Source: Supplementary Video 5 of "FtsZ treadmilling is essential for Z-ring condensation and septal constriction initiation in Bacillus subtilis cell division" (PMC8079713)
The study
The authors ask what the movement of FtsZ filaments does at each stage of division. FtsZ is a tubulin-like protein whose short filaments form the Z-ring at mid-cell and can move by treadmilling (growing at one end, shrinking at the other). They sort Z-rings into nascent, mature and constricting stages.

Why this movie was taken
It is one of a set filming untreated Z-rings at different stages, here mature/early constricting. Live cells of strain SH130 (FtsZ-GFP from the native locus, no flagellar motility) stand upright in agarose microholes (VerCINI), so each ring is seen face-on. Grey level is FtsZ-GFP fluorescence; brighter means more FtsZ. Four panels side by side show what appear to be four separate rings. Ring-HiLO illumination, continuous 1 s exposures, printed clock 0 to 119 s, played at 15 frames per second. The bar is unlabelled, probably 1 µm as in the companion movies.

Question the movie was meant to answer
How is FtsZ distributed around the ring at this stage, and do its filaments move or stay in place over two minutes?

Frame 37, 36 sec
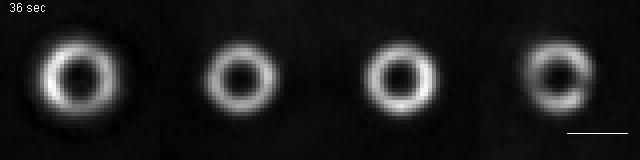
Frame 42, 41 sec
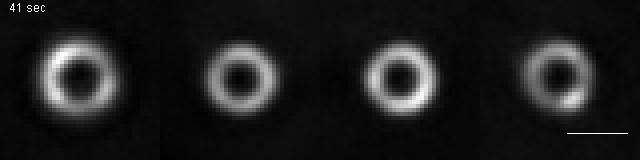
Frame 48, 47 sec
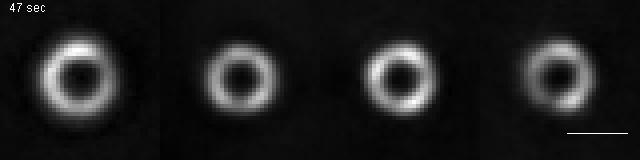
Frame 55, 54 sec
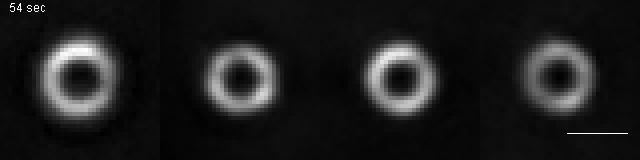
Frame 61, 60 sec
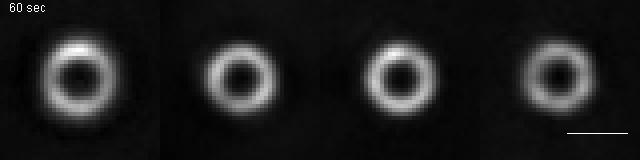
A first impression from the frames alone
Travelling FtsZ groups stall, shorten from the rear and stay put for about 18 s in two rings. Seen: in each ring a moving group stops advancing, its rear thins while its front stays, and the compact patch persists. The two then end differently: the fourth ring's patch fades in place, while the enlarged ring's lengthens and moves on in its earlier direction. Established: a subunit stays at the septum only about 8 s [PMC10994842], so a patch lasting 18 s must be renewed. Inference: front growth may be blocked, by opposing filaments or a tethered synthesis complex, while rear loss and local exchange continue. Alternatively, assembly and loss simply balance there.

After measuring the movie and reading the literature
One FtsZ group pauses in a mature ring
In one of four mature bacterial division rings a travelling group of the division protein FtsZ stops as a compact patch for about 18 seconds, and in a second ring only the front edge stops; the paper already plots both rings and reports such temporary arrests at an earlier stage.

FtsZ filaments travel around the division ring by adding subunits in front and losing them behind. The first reader saw two travelling groups stop for about 18 s, with the rear thinning while the front stayed. What caused the stops cannot be tested here: there is one colour and no single-molecule data. Only four mature rings are shown.

One of the two stalls is a clear, compact pause. In the fourth ring a group arrives at about 34 nm/s, an ordinary treadmilling speed, and its peak then stays at 58-64° from 36 to 56 s. Its rear shortens mainly while it is stopping; afterwards both edges are still. The patch brightens as the zone behind dims, then fades in place. Drift, repeated frames and saturation do not explain it. In the enlarged ring only the front holds, from 46 to 64 s. Behind it the signal splits and a second maximum catches up and merges, so it is not one patch.

The statistics are weak and point both ways. Loose stalls number 3 in 4 mature rings, 6 in 4 nascent and 3 faint ones in 4 constricting rings. Simulated independent filaments give 1.3-1.8 per 4 rings with no immobile filaments and 2.8-4.5 with 15% immobile; neither is excluded. Stalls as tight and bright as the fourth ring's occur in 0-3% of simulated rings, a chance of 0-0.13 in four rings. That favours a real arrest, but the thresholds were chosen after seeing the event. One nascent ring shows a similar stall.

I judge a real temporary arrest about 50% likely in the fourth ring and 25% in the enlarged ring; the rest is mainly overlap of unresolved filaments or a separate immobile filament. Collision is not shown: an opposing group fades as the patch stops, but a dark gap lies between them. Renewal within the patch is inferred from a published subunit stay of 8.1 s.

The source paper plots kymographs matching both rings in Supplementary Fig. 7b, unmarked, reports temporary arrest in nascent rings and 15% immobile filaments in mature ones, and in peer review suggests rear loss without front growth. PMC11473364 gives the stop-growing, keep-shrinking mechanism. What is left is one tracked example in a mature ring, without resolved contact.

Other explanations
1. Overlap of independent, unresolved filaments, with no arrest (about 35% for ring 4, about 75% for ring 1 together with rival 3).
FOR: loose stall counts are compatible with simulations; ring 1 visibly consists of two maxima that merge.
AGAINST: strict ring-4-like stall, chance 0-0.13 per four rings; front hold then resume, 0-0.10; thresholds post hoc, so weak.

2. Physical block by an opposing group (a cause of arrest, not an alternative to it).
FOR: an opposing bright group lies ahead in ring 4 and fades from 146 to 99 grey levels in 32-44 s as the patch stops.
AGAINST: a dark gap near 16°, deepest at 36 s (66 against a ring mean of 120), lies between them; track ahead of ring 1 is dim (86-112 at 340°, ring mean about 145). A thin bridging filament cannot be excluded.

3. A separate immobile filament that assembles there as the moving group dissolves (about 15% for ring 4).
FOR: 15% immobile filaments in mature rings; both edges still.
AGAINST: before 26 s this place was the dimmest part of the near ring, so it must form just as the group arrives.

4. Tether to a synthesis complex. Untested; immobile PBP2B lasts about 48 s, but there is no second colour here.

5. Drift, repeated frames, saturation: excluded for ring 4. Temporal smoothing by PureDenoise is unlikely to make an 18 s stop (inference, not tested).

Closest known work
Nearest: PMC8079713 (the source, opened): same rings, plotted; temporary arrest and immobile filaments reported. Differs: arrest described for nascent rings after collision, front and rear not tracked separately.

Nearest for mechanism: PMC11473364 (opened): treadmilling filaments stop growing at an obstacle, keep depolymerising, and shrink or dissolve; "trapped" fractions below 10 nm/s compared with living nascent and mature B. subtilis rings. Differs: the mechanism is shown in simulated filaments, not on one tracked group in a mature ring.

PMC10994842 (opened): cites the 8.1 s FtsZ subunit lifetime; immobile PBP2B 48 s. Does not test stalls in the passages read.
PMC6917738 (opened, passages): reconstituted bundles look static with ZapA while FtsZ lifetime stays about 6 s. In vitro; no stall of one group.
PMC6386697 (opened, passages): single FtsZ molecules stay still in treadmilling filaments of S. pneumoniae; no group stall in the passages read.

Left as new: one tracked example (1 of 4 rings) of a mature-ring group stopping without resolved contact.

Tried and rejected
- Two earlier stall detectors missed ring 4, a case visible by eye; their counts are discarded. The simulations in a check also had contrast far above the data. A check replaces both and finds ring 4.
- A check does not find ring 1's claimed stall (its peak wanders), but finds other events in rings 1 and 3; only 1 of its 3 mature-ring events is a claimed one. A front-edge detector was built for ring 1.
- My first report said pauses are no more frequent than overlap alone gives. That was too strong: it holds only with 15% immobile filaments in the simulation; without them the movie has about twice the expected number, on 3 events.
- Drift as the cause in ring 4: rejected. Resolved collision in ring 4: not supported.
- Simulations are mine, with assumed filament length, number and lifetime; they match contrast, not every property.
- Not run or not possible: single-molecule lifetimes, two-colour imaging, more mature rings.

